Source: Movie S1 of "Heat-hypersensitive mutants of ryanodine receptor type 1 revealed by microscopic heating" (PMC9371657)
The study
RyR1 is a calcium-release channel of the endoplasmic reticulum; mutations in it underlie malignant hyperthermia. The authors warm cultured HEK293 cells briefly with a focused 1,455-nm infrared laser while imaging calcium, and compare cells expressing wild-type or mutant RyR1.

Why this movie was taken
It is the wild-type case. HEK293 cells with doxycycline-induced (rabbit) wild-type RyR1 are loaded with fluo-4, a dye for cytosolic calcium (brighter when calcium rises). Single panel, widefield fluorescence in false colour; no colour key is given, but black/blue appears to be low and green to yellow/red high. Base temperature 24 °C; one heat pulse of 2 s, about 10 ± 2 °C, laser power 25.6 mW. Printed clock runs from -5.0 to 10.0 s over 76 frames (about 0.2 s apart); time 0 is presumably the start of heating, though this is not stated. Field about 138 µm wide; scale bar 20 µm. The heat source is not visibly marked in the frames seen.

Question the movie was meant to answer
Does fluo-4 signal change in these cells around a brief heat pulse, and if so when, how and in which cells?

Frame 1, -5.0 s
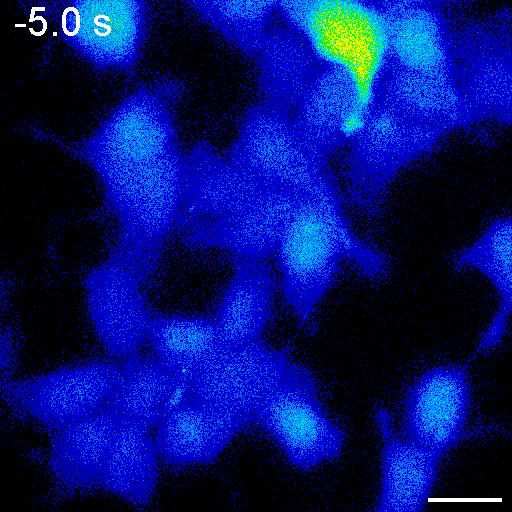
These HEK293 cells hold their cytosolic calcium low by pumping it into the endoplasmic reticulum through SERCA and out across the plasma membrane, leaving the ER as a loaded store. Here they also carry induced wild-type RyR1, the skeletal-muscle release channel, which can let that store out into the cytosol. Muscle normally gates RyR1 through the voltage sensor Cav1.1, which HEK293 cells are not expected to supply in working form, so opening should depend on cytosolic and luminal calcium, other ligands and, the question here, temperature. The experiment asks whether a 2 s warming of about 10 °C from 24 °C makes the wild-type channel release calcium.

Five seconds before the presumed pulse, the cells look to be at rest: fluo-4 is low in nearly all of them, strongest over the rounded cell bodies and faint in the thin, spread margins, as expected where a widefield image sums dye through thicker cytoplasm and nucleus. One cell with a tapering process is far brighter than its neighbours. It may have high calcium, from a leaky store or poor health, but fluo-4 is not ratiometric, so heavier dye loading or a rounder shape could explain it equally well. One frame cannot separate these; each cell must be compared with its own baseline.

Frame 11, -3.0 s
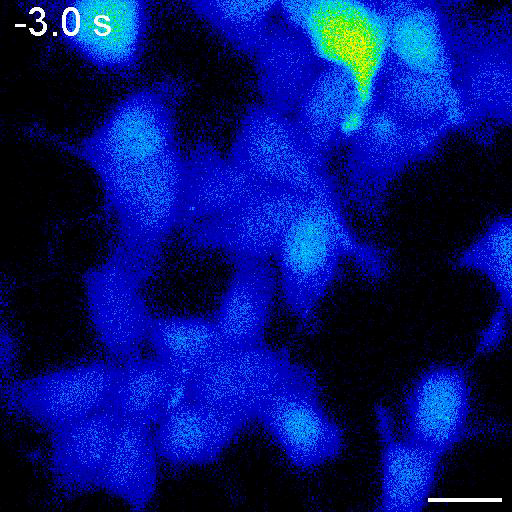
These cells keep calcium low but not perfectly constant: over these two seconds most hold their fluo-4 level within a few per cent, while a few drift slowly and independently. Two cells of the lower cluster dim by about 7-8%, whereas the rounded cell at the field edge beyond the upper-left pair brightens by about the same. Gains beside losses argue against simple photobleaching; small shifts in the balance of ER leak, calcium entry and pumping are likely, though slight movement of a cell could contribute. No cell flashes or passes a wave to a neighbour, so wild-type RyR1 at 24 °C presumably opens too rarely for regenerative release. Elsewhere, HEK293 cells expressing wild-type RyR1 showed no calcium oscillations during 8 min at rest without caffeine (PMC4482644).

The bright cell with the tapering process keeps its level, which argues against our having caught it during a brief calcium spike. Sustained high calcium, heavier dye loading or a thicker cell body all remain possible. The slow drifts mean that a later change must be judged by how sharply it starts, not only by its size.

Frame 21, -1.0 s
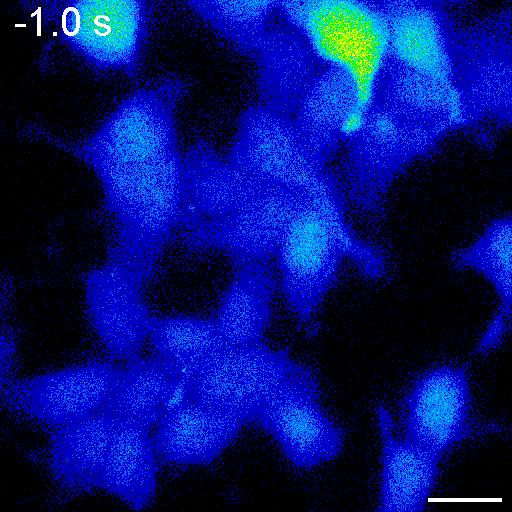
The cells stay free of calcium bursts, but the slow individual drifts continue. The same two lower-cluster cells dim by another 6-8%, the rounded edge cell gains about 6%, and a neighbour touching the tapering cell begins a similar gradual rise. Influx, leak and pumping are thus near balance in most cells and still readjusting in a few, with no sign of regenerative release through wild-type RyR1 at 24 °C.

A small, elongated bright spot within the lower cluster persists in place throughout. A local puff of release would normally fade within about a second, so this is more likely a thin cell process or dye trapped in an organelle than channel activity. Openings too brief or too local for widefield imaging at 0.2 s intervals could still be missed.

The bright cell with the tapering process declines by only a few per cent, which still does not separate high calcium from heavier loading or thickness.

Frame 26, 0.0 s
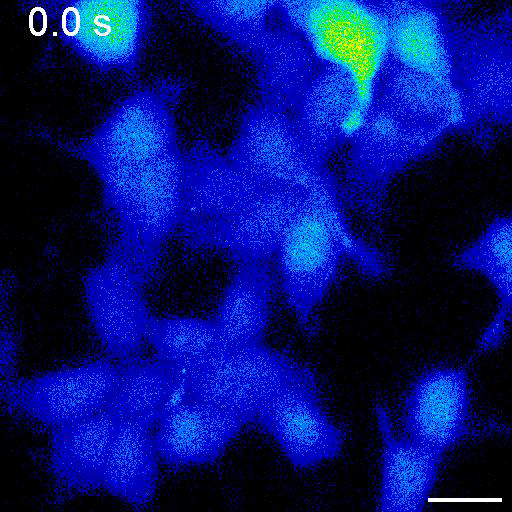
The cells reach the presumed start of heating without a burst, though not all are still. One cell in the lower cluster begins a small fluo-4 rise of about 7% within this last second, before any warming, so modest spontaneous calcium changes do occur here. The process of the tapering cell loses nearly 10% of its signal while its body hardly changes, hinting that this cell may already be lowering its calcium. Most others stay within 2-3%. Wild-type RyR1 at 24 °C therefore shows no large release at this resolution, and a sharp change starting together across cells just after this would be hard to call spontaneous.

No response at 0.0 s itself is expected if the laser is only now switching on, since little or no warming would yet have built up. Warming should act on two things at once. Fluo-4, like most dyes, generally emits less when warm, so a prompt dimming need not mean falling calcium, and it could mask a small release. Channel opening, leak and SERCA pumping also change with temperature, and their balance would decide whether cytosolic calcium really moves.

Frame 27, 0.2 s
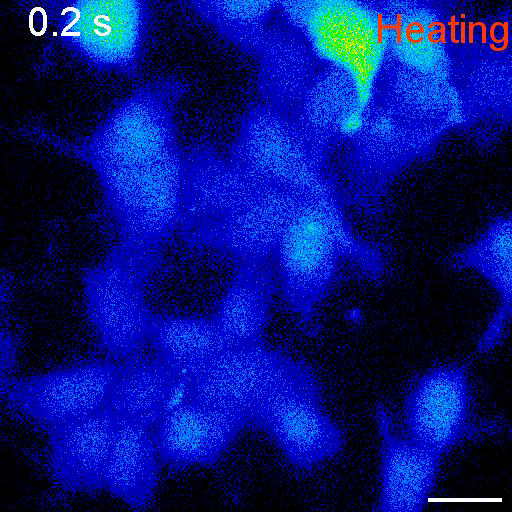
The cells have just entered the heat pulse, and none has answered with a calcium burst. The heating label first appears here, which supports time 0 as its start, and a small bright spot appears in the cell-free gap beside the central cell. A spot appears at practically the same place in the study's other HEK293 films as heating begins, so it marks the laser focus, the heat source. The central cell, only about 22 µm away, and the upper of the lower-right pair, about 33 µm away, dim by about 4-5%, as expected if the warmest dye emits less. Most cells farther off stay within flicker.

The bright cell with the tapering process, about 73 µm from the focus, dims more, by about 10%. That does not follow the expected temperature gradient and may be the first sign of calcium being cleared. The lower-cluster cell that began rising before heating brightens a little further, probably on its own course. Cell-free areas also brighten slightly across the field, probably from scattered laser light, which lifts the faintest structures without reporting calcium. No large, regenerative release through wild-type RyR1 is visible yet.

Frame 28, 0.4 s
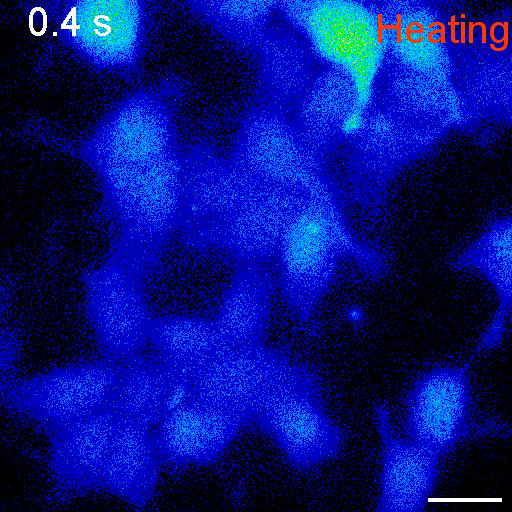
The cells are now dimming rather than flashing, so 0.4 s into the pulse there is still no sign of wild-type RyR1 emptying the store. Two kinds of dimming can be told apart. The cells nearer the heat source, the central cell and both of the lower-right pair, are about 5-6% below their resting level, while most distant ones hold within a few per cent. This prompt, small dip close to the heat fits warming lowering fluo-4's emission, and a small release could still be hidden beneath it.

The bright cell with the tapering process loses much more, roughly a quarter of its body signal already, although it lies far from the heat source. The rounded edge cell, still farther away, and a neighbour of the tapering cell also start to fall, each reversing the slow rise it showed at rest. Thermal dimming should be weaker there, so these cells are probably clearing calcium through warmed SERCA and plasma-membrane pumps. For comparison, in the same study's film of R164C-mutant cells at the same laser power fluo-4 is already rising at this time, so a mutant-like burst would have begun to show.

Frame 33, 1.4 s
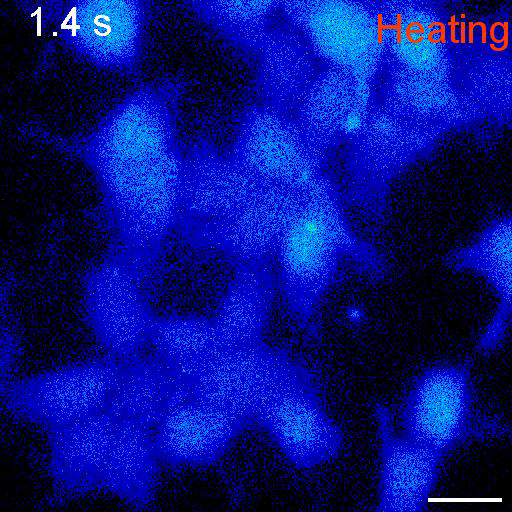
Several cells with raised fluo-4 now appear to be clearing calcium. The brightest, with the tapering process, falls by about 60% on the display scale, steeply until about 1.0 s and then more slowly, until its body is close to its neighbours' level. The rounded edge cell loses about 27% and a neighbour of the tapering cell about 13%, and the elongated bright spot in the lower cluster fades over the same period. These losses occur far from the heat source, about 70-95 µm for the three cells, whereas the cells nearest to it dipped only a few per cent, so thermal dimming of the dye cannot explain most of them. Warmed SERCA and plasma-membrane pumps outpacing leak would. That makes high resting calcium, rather than dye loading or thickness alone, the likelier reason for the first cell's brightness. Mutant cells in the same study (Y523S) also lose fluo-4 signal during heating, so the fall is not peculiar to this field.

Elsewhere the central cell and the lower-right pair recover part of their dip, and a cell above the central one gains about 10%, while a bright patch within the central cell stands out more. These small rises could be calcium leak outweighing thermal dimming, with a little scattered laser light added. No cell shows a burst or spreading wave, so large-scale release through wild-type RyR1 is still not evident during heating.

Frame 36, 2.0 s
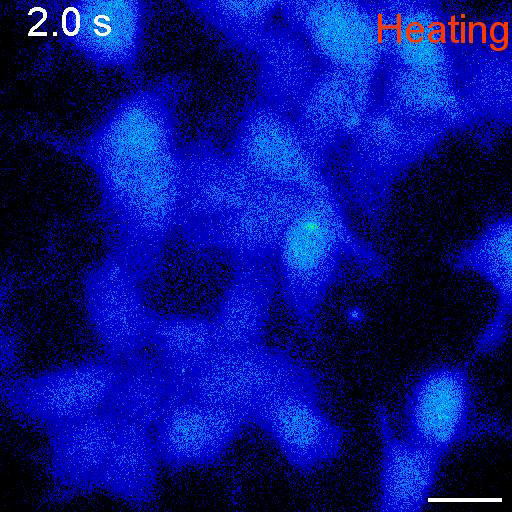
The formerly brightest cell keeps losing fluo-4 signal as the 2 s pulse ends, while wild-type RyR1 still shows no burst of release. Its body fades a little further, to about its neighbours' level, and its tapering process, still distinct at 1.4 s with a bright tip, fades gradually until it hardly stands out. Loss from both parts suits continued calcium clearance, probably by warmed SERCA and plasma-membrane pumps, although defocus could erase so thin a process too.

Most other cells hold their levels within flicker, including the lower-right pair, so the small rises seen by 1.4 s have not grown into regenerative release. The central cell's bright patch stays confined, again unlike a spreading wave.

In HeLa cells, earlier work reported that calcium fell during heating and surged on recooling, when pumping slowed while IP3 receptors stayed open. Here too, the coming temperature drop is therefore a critical test; a quiet heating phase does not rule out a later response.

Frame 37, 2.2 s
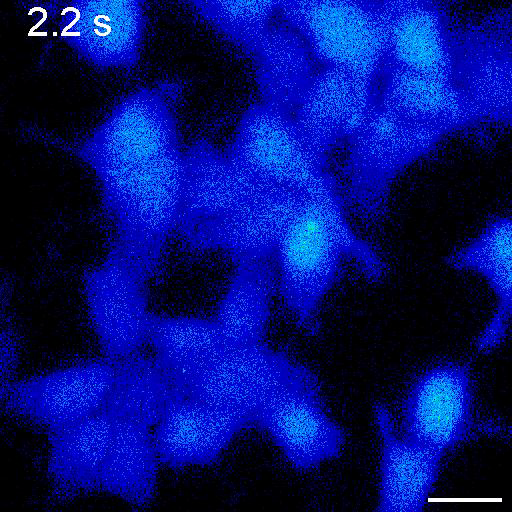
The cells have just been released from heating, as the label and the laser spot in the cell-free gap are gone, and the first cooling frame brings no large surge of calcium through wild-type RyR1. Fluo-4 does step up by about 4-6% at once in a group of cells within roughly 45 µm of the heat source: the central cell, both of the lower-right pair, the end cell of the lower cluster and the cell at the right edge. Most distant cells stay level or dip slightly. This step roughly mirrors the dip at the start of heating, so dye emission returning as the cells cool is the simplest explanation. If pumping slows before leak or open channels do, calcium would go on building up over the following frames.

Cell-free areas darken at the same moment, so the crisper cell margins probably reflect the end of scattered laser light rather than any change in the cells. The cell with the tapering process does not step back up at all, so its loss during heating cannot have been thermal dimming. The central patch remains confined, with no wave leaving it.

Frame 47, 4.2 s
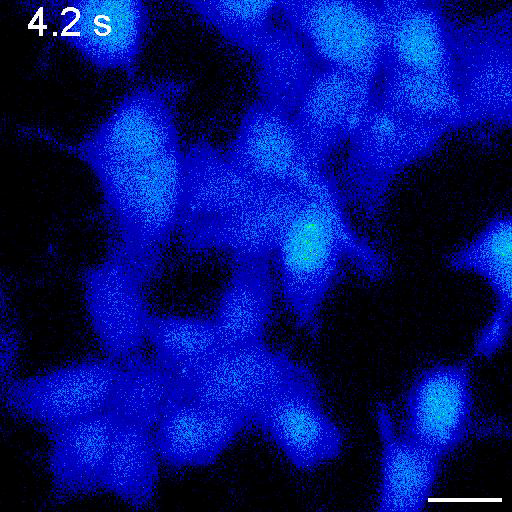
The cells pass the first two seconds of cooling without a burst or wave, but some near the heat source keep gaining fluo-4 signal beyond the step seen as the laser went off. The cell at the right edge climbs steadily from about 8% to about 23% above its resting level, its lower process brightens with it, and the central cell goes from about 3% to 10% above rest. The dye's own thermal recovery should be faster and should not overshoot the resting level, and the image stays in register, so a modest calcium rise is the likelier explanation. Pumps slowing on recooling while a small leak through RyR1, IP3 receptors or calcium entry continues would produce it. The upper of the lower-right pair stays about 10% above rest.

This is far weaker than a regenerative release. In the same study's Y523S-mutant film, nearly all cells climb back from their heating dip to above baseline by this time. Here most cells hold their levels, and the central patch sends out no front. The cell with the tapering process does not recover, and the rounded edge cell regains only a little of its loss.

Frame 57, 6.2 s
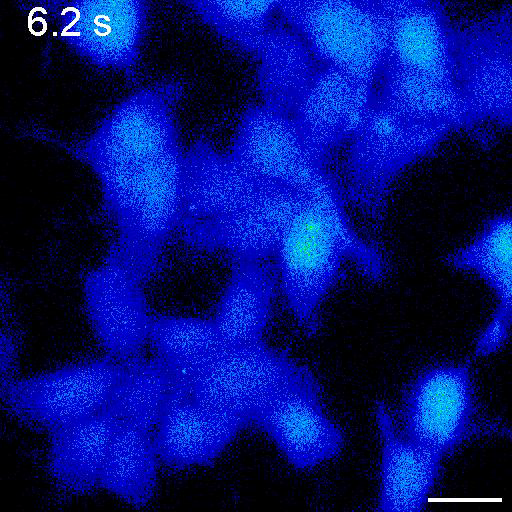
The cells have largely settled four seconds after heating ended, and none has fired a regenerative burst. The modest rises near the heat source have levelled off instead: the right-edge cell holds at about 25% above its resting level and the central cell at about 12%. With the temperature probably back near 24 °C, thermal changes in dye emission should be over, so these plateaus suggest that leak and pumping have found a slightly higher calcium balance in those cells. No front crosses between touching cells. Wild-type RyR1 has probably not been driven into regenerative release by a step to roughly 34 °C, although the movie cannot show how full the stores are.

The upper of the lower-right pair brightens gradually across its whole body, from about 9% to 16% above rest, without a flash or a clear front. A slow calcium rise in that cell is likely, though a slight change in cell shape could add to it. The neighbour of the tapering cell dips a little further and then begins to recover, while the tapering cell itself stays at its low level.

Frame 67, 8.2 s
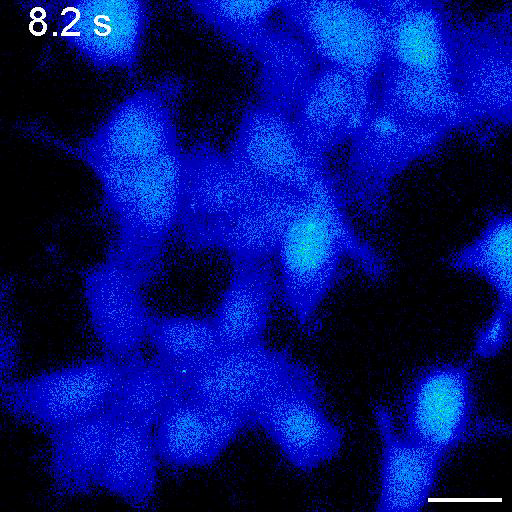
One cell is still changing its calcium slowly, six seconds after heating ended, while most hold their new balance of leak and pumping. The upper of the lower-right pair brightens further across its whole body, peaks at about 23% above its resting level near 7.6 s, and has begun to fall by 8.2 s. So late and gradual a rise, in one cell and with no front, is not the fast burst expected when RyR1 channels recruit one another. It looks more like a slow, small imbalance between leak or entry and pumping, and may be spontaneous, since other cells drifted at comparable speed before heating.

The process of the right-edge cell also brightens while its body stays level, and two cells of the lower cluster rise by about 4%. The central cell drifts down slightly. No wave leaves any of these cells, so a delayed, shared response now looks unlikely. This applies only to this heat dose; wild-type RyR1 might still open with stronger heating.

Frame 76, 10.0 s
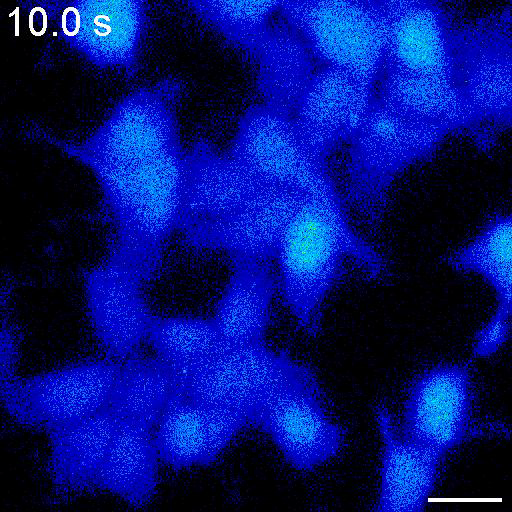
The cells end the recording with slow, individual calcium adjustments but no burst. The upper of the lower-right pair falls back from about 19% to 8% above its resting level, completing a rise and decline that lasted several seconds, and a lower-left cell dims after a smaller rise of the same kind. Falling signals like these fit pumps restoring the balance. Another lower-cluster cell is still rising by a few per cent, and the right-edge and central cells stay about 23% and 12% above rest. No wave crosses the cluster, so neither the 2 s pulse nor the eight seconds of recovery brought visible regenerative release through wild-type RyR1.

The tapering cell remains about 60% below its resting level, and the rounded edge cell about 20% below. I credited these losses mainly to warmed pumps, but persistence long after cooling shows that pump speed alone does not keep them low. Both may have been held at raised calcium beforehand by a leak or entry that heating helped to end; dye loss from the tapering cell also remains possible.

The wild-type channel therefore seems to tolerate this heat dose, though the movie itself does not confirm filled stores or working channels. The same study's R164C-mutant film, in which nearly every cell brightens during heating at the same laser power, shows that a burst would have been detectable.

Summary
HEK293 cells keep cytosolic calcium low by pumping it into the ER and out of the cell; induced wild-type RyR1 gives the ER store an additional exit. From -5.0 to 0.0 s no cell flashes, but several drift slowly up or down by about 10-20%. Heating, labelled from 0.2 to 2.0 s and marked by the laser spot in the cell-free gap, brings no regenerative release. Cells nearer the spot dim by about 5-6% at once, as expected of a warmed dye. The bright cell with a tapering process, about 73 µm away, loses about 60% of its signal, mostly by 1.0 s; a rounded edge cell loses about 30% and a neighbour of the tapering cell about 14%. Warmed pumps clearing raised calcium fit these losses best, but the tapering cell never recovers, so something else, such as an ended leak or dye loss, must keep it low. On cooling, the central and right-edge cells rise gradually to about 12% and 25% above rest and stay there, and the upper of the lower-right pair rises and falls over several seconds. The wild-type channel thus appears to stay below its threshold for large-scale release at this heat dose. Sizes are approximate, read from a false-colour display.

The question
Fluo-4 does change around the pulse, differently between cells. During heating there is a prompt, small dip in cells near the heat source (0.0 versus 0.4 s) and a large or moderate fall in three cells far from it (0.0, 0.4, 1.0 and 1.4 s). After heating there is a modest, graded rise in a few cells within about 45 µm of the source (2.2, 4.2 and 6.2 s), one of which peaks near 7.6 s and declines by 10.0 s. No cell bursts and no wave spreads. The same study's R164C-mutant film at the same laser power shows nearly every cell brightening during heating, so the movie answers clearly that this pulse triggers no such shared release here. It answers only partly how small calcium changes behave: fluo-4 is temperature-sensitive and not ratiometric, scattered laser light adds a little signal during heating, and some cells drift beforehand. Filled stores and working RyR1 are not shown.

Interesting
1. Three cells lose signal during heating although they lie farther from the heat source than cells that hardly change. The edge cell and the neighbour had been rising at rest, so heating reversed their direction. Pump-driven calcium clearance is probable; the Y523S-mutant cells also dim during heating but recover within about two seconds, whereas the tapering cell does not. Co-loading a calcium-insensitive dye, blocking SERCA with thapsigargin, adding propidium iodide and repeating without heat would separate clearance, dye leakage and chance.

2. The central and right-edge cells settle about 12% and 25% above rest after cooling. Their own baselines were steady and the rise began on cooling, so the change is well supported; its cause is not. Pumps slowing while a small leak or entry continues is likely. Ratiometric imaging, with RyR1 blocked by dantrolene or calcium removed from the medium, would test it.

3. No large recooling burst appears, unlike that reported in HeLa cells, though the small rises in item 2 could be a weak, local form of it. Few IP3 receptors or RyR1 channels may be open here, or the stores may be poorly filled. The absence of a burst is fairly certain, the reason a guess. Caffeine, low-dose IP3-generating agonist before heating, an ER calcium sensor and graded heat pulses would distinguish these.

